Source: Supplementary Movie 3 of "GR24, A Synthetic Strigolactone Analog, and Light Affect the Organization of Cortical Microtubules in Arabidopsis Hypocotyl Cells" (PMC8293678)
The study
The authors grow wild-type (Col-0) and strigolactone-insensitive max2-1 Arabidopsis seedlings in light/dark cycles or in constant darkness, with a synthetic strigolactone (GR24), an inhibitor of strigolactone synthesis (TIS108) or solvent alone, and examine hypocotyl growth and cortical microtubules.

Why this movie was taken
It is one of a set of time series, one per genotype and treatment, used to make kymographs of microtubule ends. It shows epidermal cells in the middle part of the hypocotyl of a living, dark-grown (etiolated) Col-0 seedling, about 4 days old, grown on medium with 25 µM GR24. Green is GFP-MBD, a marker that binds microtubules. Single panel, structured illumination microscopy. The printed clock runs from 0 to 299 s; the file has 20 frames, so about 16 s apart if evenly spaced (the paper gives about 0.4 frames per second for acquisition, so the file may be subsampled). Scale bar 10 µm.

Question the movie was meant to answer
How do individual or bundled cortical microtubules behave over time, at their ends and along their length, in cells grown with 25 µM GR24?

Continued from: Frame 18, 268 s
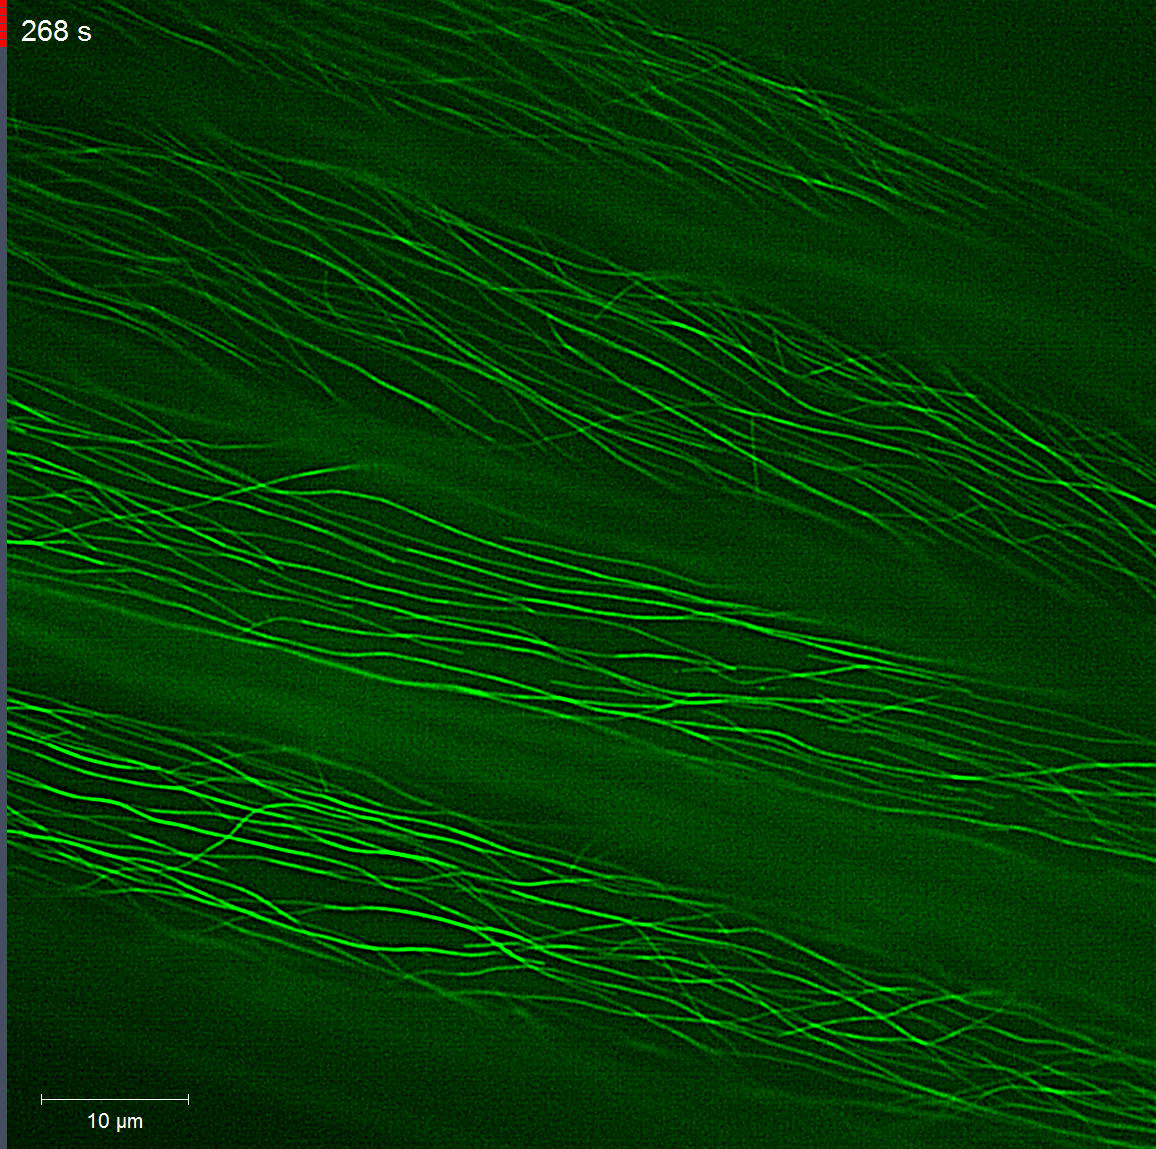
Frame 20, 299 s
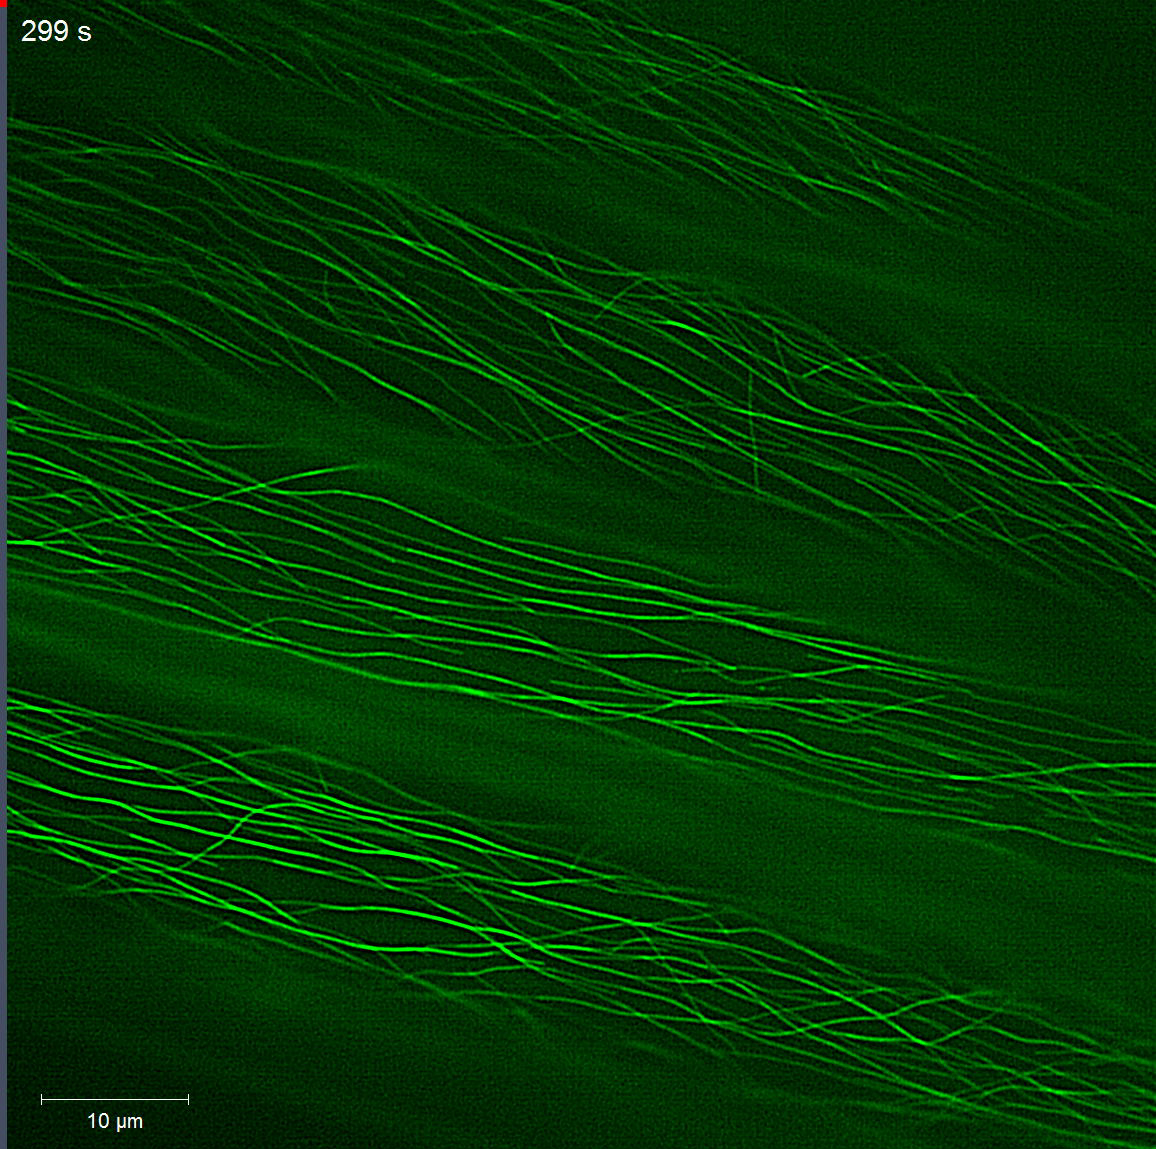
The array goes on rebuilding microtubules it had lost. In the second cell, the upper end of the steep microtubule grows about 3 µm in 31 s, roughly 6 µm/min, adding length by 284 s and more by 299 s, while the lower end stays put. It passes the oblique bundle it had reached at 268 s and retraces its old course. Growth, pause, shrinkage and regrowth at one end are what dynamic instability at a plus end predicts. The newer steep microtubule nearby also lengthens, by 284 s.

In the third cell, the oblique microtubule that had shrunk away by 174 s continues to regrow, advancing about 2 µm, near 4 µm/min, along the line it followed before. It has not yet regained the bundle it touched from 111 to 158 s. The lowest cell's lost slant has not returned.

After five minutes, the long bundles still keep their longitudinal-to-oblique paths. GR24-grown cells therefore retain turnover at ends within persistent bundles, but attributing rates or stability to GR24 needs matched measurements in the solvent and max2-1 series.

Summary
Each epidermal cell holds a cortical microtubule array pinned to its plasma membrane, longitudinal to oblique throughout. Turnover is clearest at filament ends while shared tracks persist: the lens-shaped pair and much of the oblique bundle in the lowest cell are recognisable from 0 to 299 s.

In the second cell, a steep microtubule appeared by 31 s, grew from one end until about 143–158 s and paused until 221 s. It shrank from about 13 µm to 3.6 µm by 252 s, mostly within 16 s, then regrew to about 8 µm by 299 s. Its other end stayed put, as expected of a dynamic plus end and a held minus end, though GFP-MBD does not show polarity.

In the third cell, an oblique bundle's end lost about 9 µm by 31 s, met a neighbour at 143 s, withdrew by 158 s, returned by 190 s, passed it by 205 s and joined a farther bundle by 268 s. Another oblique microtubule there met a bundle at 111 s, lost about 7 µm by 174 s and later regrew along its old line. The lowest cell's thin slant withdrew by 174 s and was gone by 190 s. None of this changed the overall orientation.

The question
The movie answers partly. In GR24-grown cells, individual ends mostly grew at about 4–8 µm/min, paused, shrank at roughly 14–30 µm/min in the clearest losses (0–31, 174, 205, 237 s) and often regrew. Bundles largely kept their paths while members came and went: at the lowest cell's upper edge, one dimmed as a partner on the same track grew (126–143 s). Encounters ended in crossover, withdrawal, pause then catastrophe, or apparent bundling. A model of this array uses about 6 µm/min growth and 13 µm/min shrinkage (PMC10095967), so dynamics here are not obviously suppressed.

Polarity and events between frames about 16 s apart remain unresolved, and severing is inferred at most once (top cell, 158 s). The solvent movie also shows longitudinally ordered arrays, so that layout alone cannot be credited to GR24. Whether GR24 changes rates or stability needs matched measurements across the solvent and max2-1 series.

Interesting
The third cell's bundle end withdrew after one encounter but later passed the same neighbour, while its oblique microtubule waited about 45 s at a bundle before catastrophe. In other Arabidopsis epidermis, such pauses precede encounter-based catastrophe, and tighter cortical attachment makes it likelier (PMC4715342). Attachment may set the outcome here too; that is a guess from two cases. Scoring encounters by angle and tip swing, with EB1 in wild type and clasp, would test it.

In the top cell, the stretch behind the growing end of a steep microtubule vanished between 143 and 158 s, while the leading piece lasted until 221 s. Katanin severing at a crossover, with shrinkage of the new plus end, would explain it. I am moderately sure, because no cut is resolved. GFP-KTN1 imaging at about 2 s per frame would decide.

A short, steep segment at one end of the second cell's visible part grew to nearly 4 µm by 31 s, then kept roughly its length and place from 47 to 299 s while longer filaments turned over. It could be capped or strongly anchored, with its bent end lying against a neighbour. Its persistence is clear, its cause unknown. Photobleaching would distinguish a static lattice from continual replacement.

